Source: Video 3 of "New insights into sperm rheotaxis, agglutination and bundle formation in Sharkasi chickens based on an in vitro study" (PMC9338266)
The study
Hens store live sperm for weeks in narrow sperm storage tubules, but the oviduct wall is thick and opaque, so sperm are hard to watch there. The authors collect semen from naked neck Sharkasi roosters by abdominal massage, dilute it in Beltsville poultry semen extender and film the sperm under a microscope. For flow experiments they use a microfluidic channel 200 µm wide and 20 µm high, with flow driven by hydrostatic pressure.

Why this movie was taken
It is part of the basic description of how sperm from these roosters behave after ejaculation. The sperm are untreated apart from dilution. It is a single transmitted-light view (the paper mainly uses phase contrast) with no fluorescent marker; the blue-green tint carries no information. No clock, scale bar or label is printed. Frame interval, magnification, dilution, time since collection, and whether the sample is in the channel or under flow are not stated for this movie.

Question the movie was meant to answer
How are the sperm arranged, how do they move, and does either change during the recording?

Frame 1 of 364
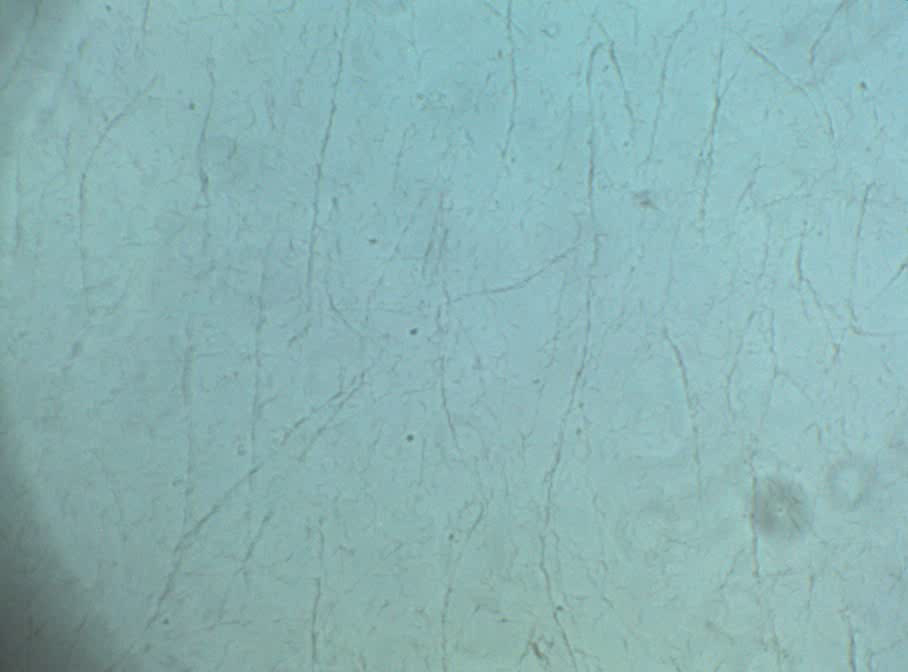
These are ejaculated rooster sperm, thread-shaped cells roughly 0.1 mm long in other work, each with a slender, slightly curved head, a short mitochondria-rich midpiece and a long flagellum. Dynein motors slide the axoneme's microtubules past each other, sending bends down the tail that push the cell forward. In the hen, such motility helps sperm enter the storage tubules and hold position there, where they are often described lying packed in parallel. This recording asks whether untreated sperm also associate outside the female, how they then move, and whether the arrangement lasts.

The population already has two arrangements: many short, fine, variously oriented threads, probably single sperm or visible parts of them, and much longer, darker strands. The strands extend far beyond the short threads, and some fork or fray at their ends, so I read them as many sperm lying side by side and overlapping end to end in bundles. Most share one rough axis, though a few run obliquely or join others. Sperm aligning with neighbours could produce this, but so could flow, shear during loading, or seminal strands to which cells adhere. One still cannot separate these, nor show which cells are beating or which way they swim.

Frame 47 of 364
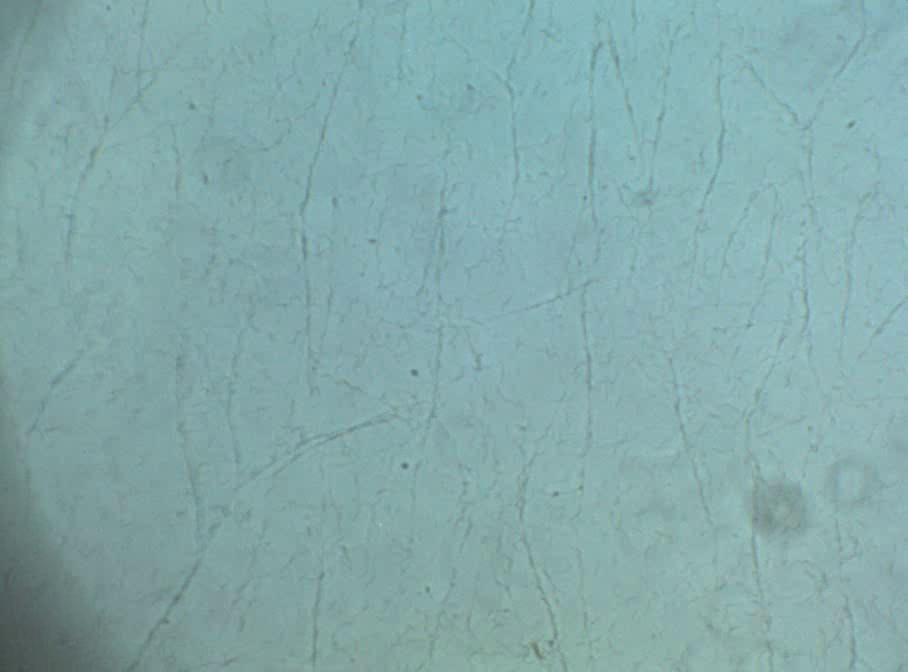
The sperm strands are labile associations: they bend, converge and come apart while keeping their shared axis. The oblique bundle at the lower left keeps its lower part while its forked upper part sags and its two branches close together. Near the upper right, two oblique strands now meet a lengthwise one in a Y. Beside it, an inverted V that was already there at frame 1 keeps its apex in place, while its right arm lengthens and converges with a neighbouring strand at a fixed speck. The longest central bundle has separated into laterally offset segments, and another strand has become distinct at the left edge.

At least three free particles, well apart, drift the same way along the shared axis, so the medium is probably flowing slowly past these cells. Several other specks do not move at all; they are probably stuck to the glass or lie in the optics and say nothing about flow. Neighbouring strands nevertheless change differently, so probably beating sperm join, slide along and leave the bundles. This weakens the idea of a rigid seminal scaffold, though flexible mucus strands remain possible. Single sperm cannot be followed well enough to give their swimming direction.

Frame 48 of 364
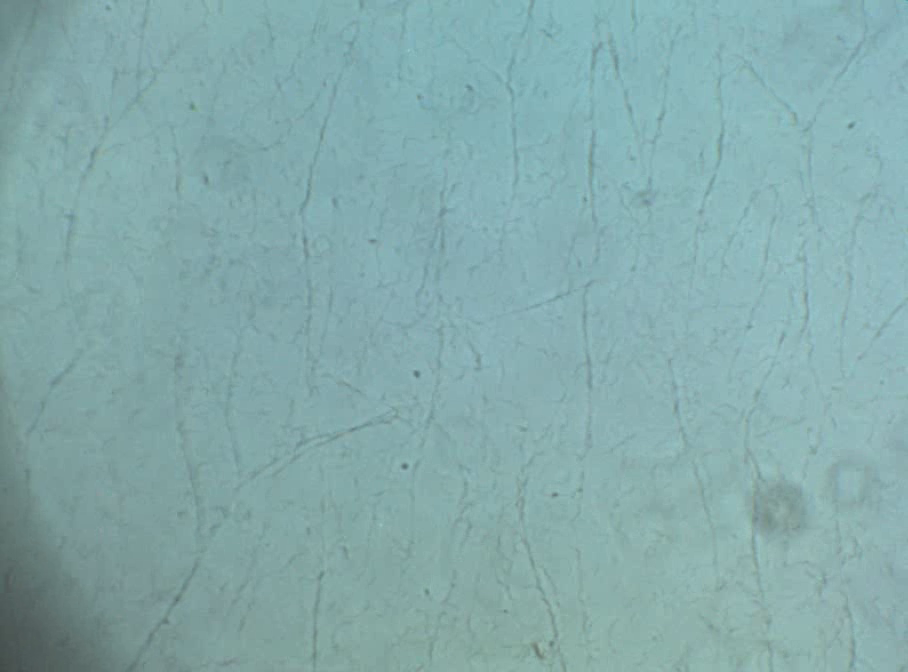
Over this single frame step the large-scale order holds: the Y junction, the V and the oblique lower-left bundle all keep their positions and shapes. Reorganisation of the bundles is therefore slow compared with one frame.

The finer threads between them differ much more. Many single sperm, or visible parts of them, take new shapes or positions while the long strands beside them stay put. This fits flagella beating quickly within a more persistent collective arrangement, although video compression may refresh faint detail in one step and exaggerate the change.

One strand left of the large out-of-focus body now shows a slight break partway along, and its lower part can be traced farther down the same line. Sperm sliding along their neighbours could do this, but so could a change in focus or contrast, so I treat it as tentative. One free particle shifts only minimally and others do not, giving no sign of strong bulk flow.

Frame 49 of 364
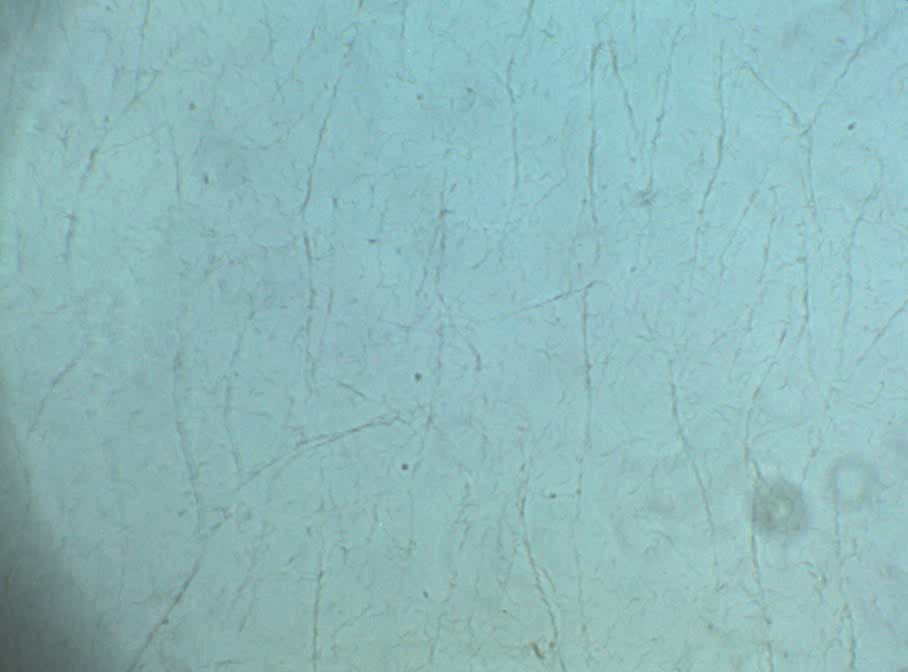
The sperm keep their collective arrangement over another single-frame step. The Y junction, the V and most long bundles hold their position and axis, so whatever aligns these cells persists while the finer threads around them again differ. That contrast fits rapid flagellar beating among single sperm beside slowly reorganising bundles. However, the whole field brightens and faint detail is redrawn in this step, so I would not count individual thread changes as cell movements.

The forked oblique bundle at the lower left is the best candidate for real change: its two branches look less separate along their middle, continuing the closing noted earlier. Sperm probably draw together there as they slide alongside one another, but the contrast change could produce much the same appearance. One free particle shifts very slightly while its neighbour barely moves, which again gives no sign of strong, uniform flow. Neither swimming direction nor how the bundles hold together can be read from this step.

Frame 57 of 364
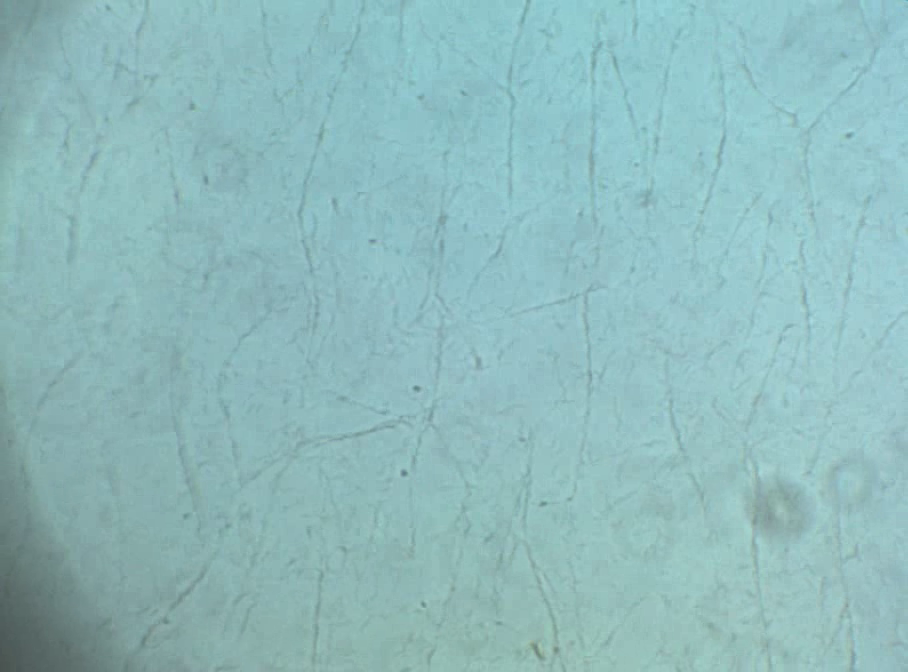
The sperm are rebuilding their bundles piece by piece over these few frames while keeping the shared axis. Right of the Y, a strand that was hooked at its top straightens and becomes a clearer, continuous line. The strand below the Y now reads as two laterally offset segments, and a new oblique strand emerges near the centre. At the lower left, the oblique bundle is interrupted midway, and its upper part stays against a neighbouring, more bowed strand that already touched it at frame 49. Sperm probably swim along one another, pulling some bundles taut and switching partners where they touch. The fork's two branches remain distinct, so the closing I suspected at frame 49 is not supported.

Several free particles drift steadily the same way along the shared axis, and the Y moves with them but only about half as far. The bundles are therefore partly carried and partly held back: some of their sperm may be attached to a surface, or may swim against a weak flow. Swimming direction remains unresolved.

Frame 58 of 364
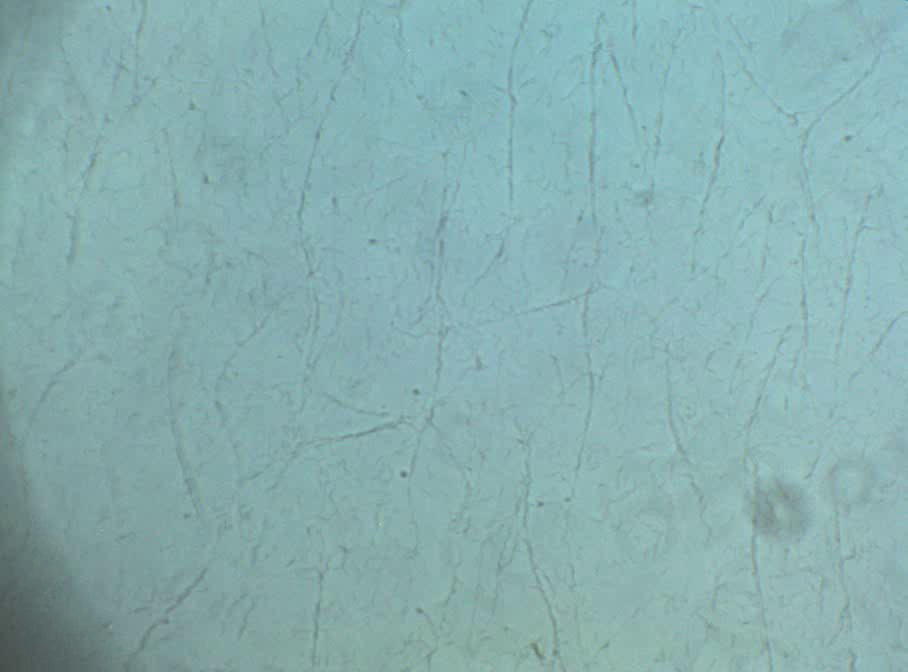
The sperm keep their bundled order over this single step: the Y, the V, the offset segments below the Y and the fork at the lower left all hold their places, so bundle rearrangement is again slow relative to one frame. Between the bundles, many more short threads become distinct at varied angles, showing a large population of unbundled or loosely attached sperm. Their abrupt appearance coincides with a field-wide change in contrast and sharpness, so it is probably mostly image refresh rather than sperm leaving bundles.

The same caution applies to the strand at the left edge, whose upper end now arches over, and to the bowed strand beside the oblique bundle. The bowed strand's lower part fades where they met, so I would downgrade the partner switching suggested at frame 57 to a possible brief contact. Free particles shift only slightly, giving no sign of a flow surge. Swimming direction remains unresolved.

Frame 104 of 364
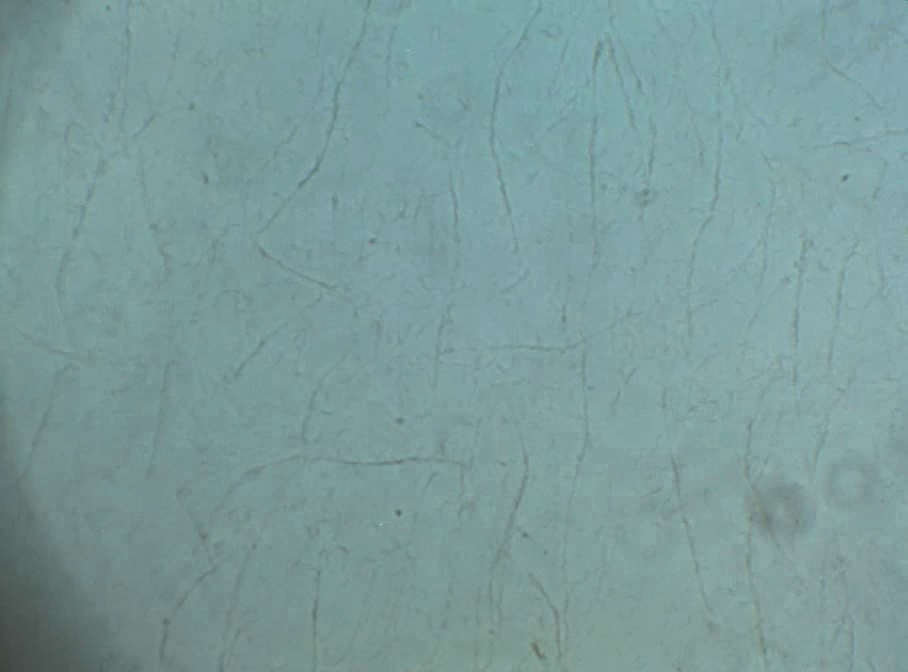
The bundles are now buckling and breaking rather than simply shifting along their shared axis. The long bundle left of centre begins as a gentle curve, and its bend pushes steadily sideways until it forms a sharp elbow, with a gap opening at its tip late in the interval. The bowed strand near the left edge bends, then parts midway late in the interval; its lower piece meets the oblique lower-left bundle, so the partner switching I downgraded at frame 58 regains support. The Y comes apart limb by limb between about frames 76 and 90. The V keeps its apex, but the neighbour that met its right arm is replaced: one strand now runs from near the apex to the fixed speck.

Free particles drift a short way along the axis, and the two crosswise bundles near the centre move about as far while flattening, so these pieces are probably carried by fluid. The elbow also moves down the drift, while the lower end of its bent segment stays almost in place. Flow pushing a flexible bundle against a held end would buckle it sideways without any swimming. Sperm pushing in opposite directions within the bundle could do the same, as in other dense active filament systems, and the movie does not separate the two.

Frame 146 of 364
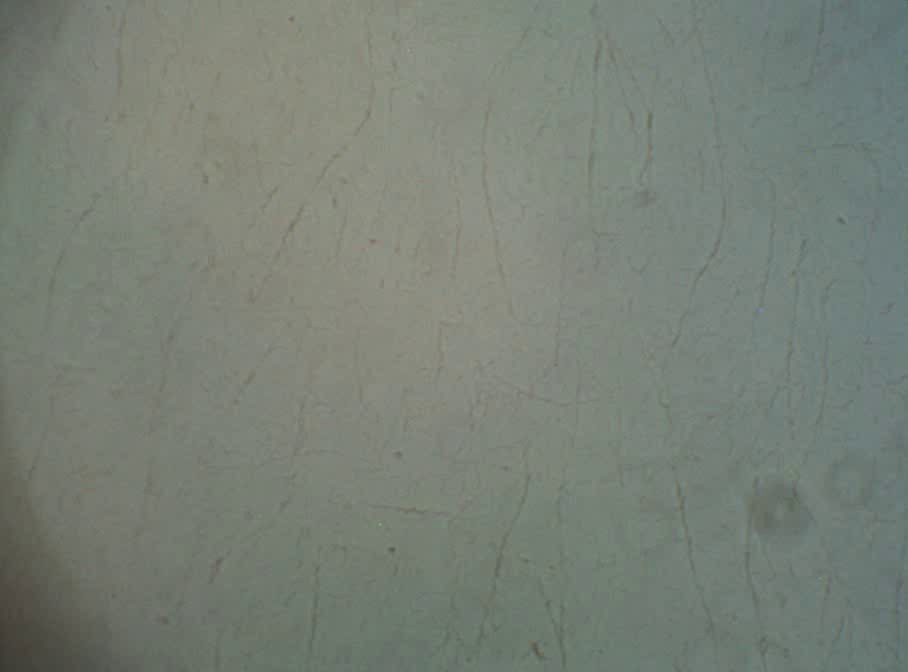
The buckled bundles break at their bends, and much of the surviving material returns to the shared axis. The elbow left of centre finishes parting early: its upper limb straightens, while its lower limb becomes a loose, curved crosswise piece that shortens and is lost before the field dims. The long crosswise bundle near the centre loses its arched side and persists as a short remnant. Near the left edge, a short lengthwise strand gains an end-to-end continuation, so alignment is being rebuilt as well as broken. Beating sperm probably slide off the fragments and rejoin neighbours, although a piece could also leave focus.

Both crosswise remnants travel along the axis about as far as, or slightly farther than, the free particles, supporting my frame 104 suggestion that such bundles are partly carried by fluid. The V keeps its apex in place against that drift, and the strand beside its right arm still ends at the fixed speck, so local attachment may hold both. Right of the V, another long strand progressively bows sideways, showing that bending continues. Swimming direction remains unresolved.

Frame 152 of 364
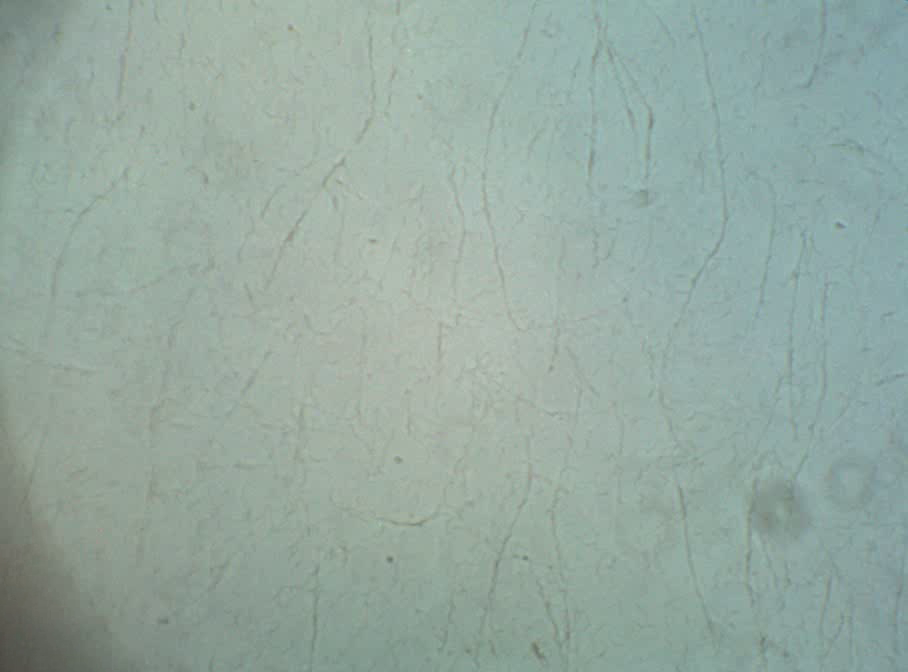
The bundles continue to bend over these few frames, while the shared axis and the V's fixed apex persist. The lower crosswise bundle changes most clearly: it starts nearly straight, then progressively sags into a shallow arc as its middle moves along the shared axis. Nearby free particles drift the same way, one almost as far as the middle of the arc and one less than half as far, so the flow is uneven. Fluid drag on the middle, with the ends held back by neighbouring sperm, could therefore produce this bow, although active forces from beating sperm may add to it.

Right of the V, the long bowed strand keeps its elbow, and its lower part now reads as a continuous S-shaped curve. Sperm pushing within a partly held bundle would probably bend it this way, but drag on a held bundle could too.

The oblique lower-left bundle becomes fainter and less continuous even as the field brightens, so sperm may be dispersing from it or leaving focus. Newly distinct fine threads probably owe much to the brightening, and swimming direction remains unresolved.

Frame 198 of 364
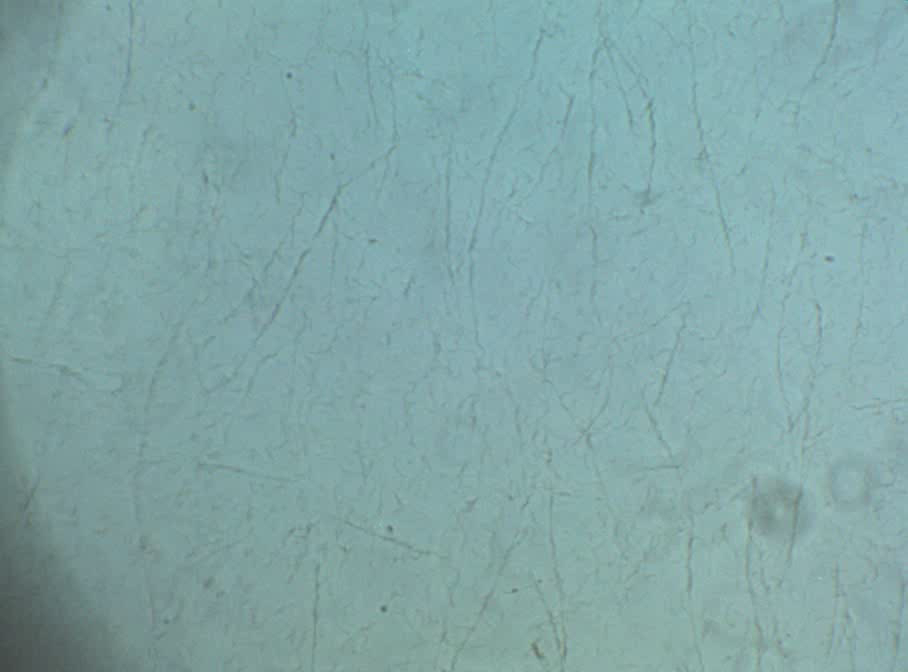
The bundles repeat the cycle of bending, breaking and straightening. Right of the V, the bowed bundle keeps its elbow at first, then parts near it; its upper limb straightens, while the lower limb becomes a separate, kinked oblique piece. Tension or compression released at the break could straighten the limb, but the sperm probably also slide along it into line. Left of centre, the oblique bundle loses its upper limb and then meets a neighbouring strand instead, supporting partner switching. The next long bundle loses its hooked lower end and runs close beside a shorter one, so alignment is also rebuilt.

Free particles drift steadily along the axis, but the arched crosswise bundle lags behind them and becomes a nearly straight oblique strand. The drag explanation I gave for its arch at frame 152 is therefore insufficient; sperm activity or changing contacts probably reshape it. The V's apex stays where it was, and the strand beside its right arm still ends in a curve on the fixed speck, consistent with local attachment at both points. Swimming direction remains unresolved.

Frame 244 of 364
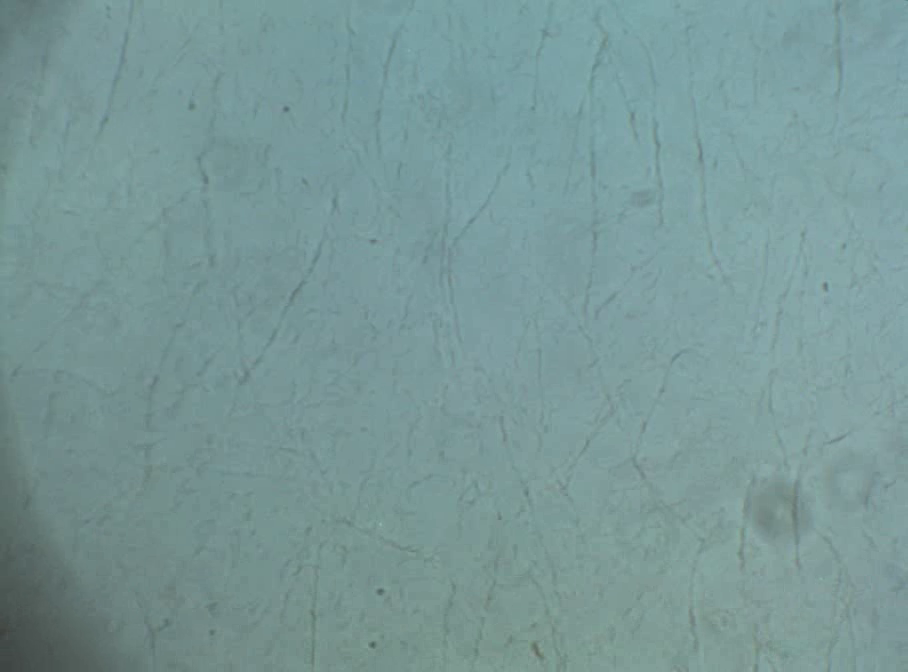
The bundles keep turning over by parting at one contact and rejoining at another. Left of centre, the oblique bundle drops its upper limb by about frame 213 and keeps its new upper end at a fixed speck, while the freed limb joins a neighbour. Near the centre, the long curved bundle loses continuity high up, and its lower portion leans into the neighbouring lengthwise strand, making a new Y. Around the out-of-focus body, two strands briefly converge into a V and then run parallel again. Beating sperm probably slide between bundles at such contacts, though a strand could also leave focus.

The kinked piece from the earlier break keeps its elbow while moving along the axis as far as the free particles or somewhat farther, so it is probably carried. The crosswise strand at lower centre stays put as a particle beside it drifts past, so local attachment or opposing sperm forces probably hold it. The strand beside the V's right arm leaves its speck, straightens and passes beside it, so such contacts form and release. Field dimming may explain the loss of fine threads, and swimming direction remains unresolved.

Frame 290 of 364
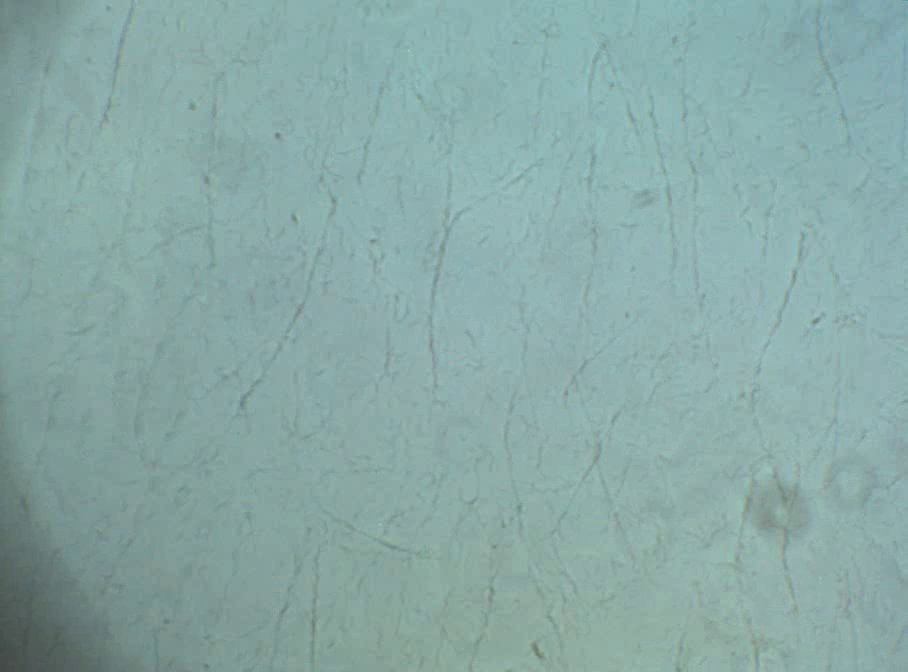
The sperm are pulling several loose associations into tighter, more continuous bundles. At the new Y near the centre, the doubled stem becomes one bold line and the junction creeps up the axis while free particles drift down it. The branch is probably zipping onto its neighbour as sperm slide along it, because drift alone would carry the junction the other way. Right of the V, one strand's bent tail swings into line beside a neighbour, while farther right, a faint strand becomes one long, distinct bundle.

Bending also continues: the uppermost strand on the far right first hooks one way, then loses the hook and tilts the other. Such a reversal fits changing active forces better than steady flow, though a contact may have let go. The kinked piece loses its elbow and is no longer traceable as one unit, so it probably dispersed or regrouped. The crosswise strand at lower centre again resists the drift, supporting local attachment or opposing sperm forces. Swimming direction remains unresolved.

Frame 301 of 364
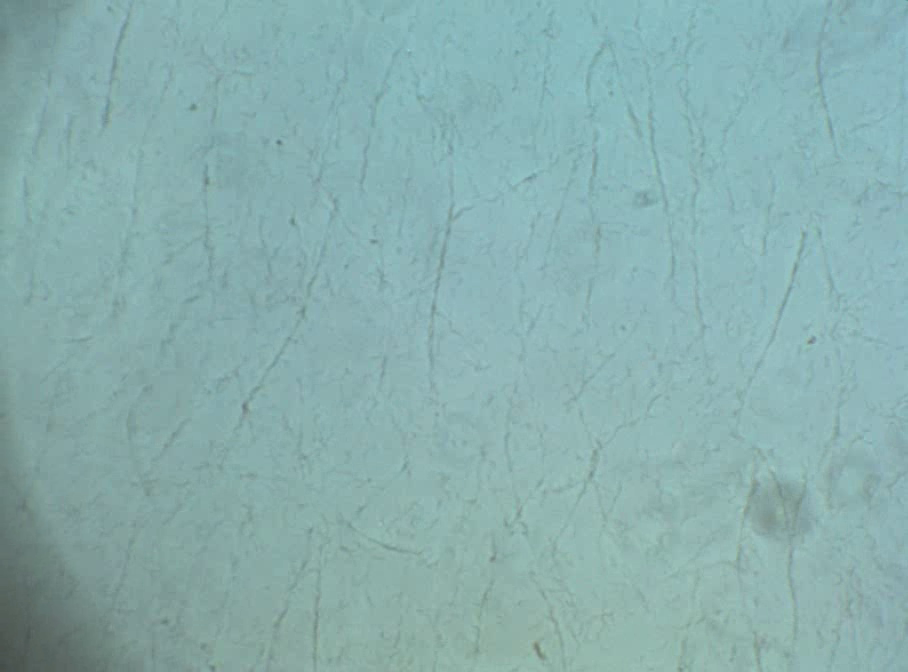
The bundles are straightening and bridging to one another while some contacts dissolve. Just right of the V, the wavy oblique strand becomes a nearly straight, longer line. The Y's branch also straightens and now reaches a neighbouring lengthwise bundle. Sperm probably slide past one another and draw these strands taut as they extend, although drag on a strand held at both ends could do the same.

The Y's junction barely moves while free particles drift down the axis, so it still resists the flow, but the upward creep noted at frame 290 has not clearly continued. Below it, a crossing of several strands loses its lower right limb and stays reduced after the field brightens again, so dimming alone does not explain the loss; sperm may have dispersed or left focus.

At lower left, an oblique strand forms beside the bold bundle and parallel to it, again suggesting local alignment between neighbours. The shared axis persists, but swimming direction remains unresolved.

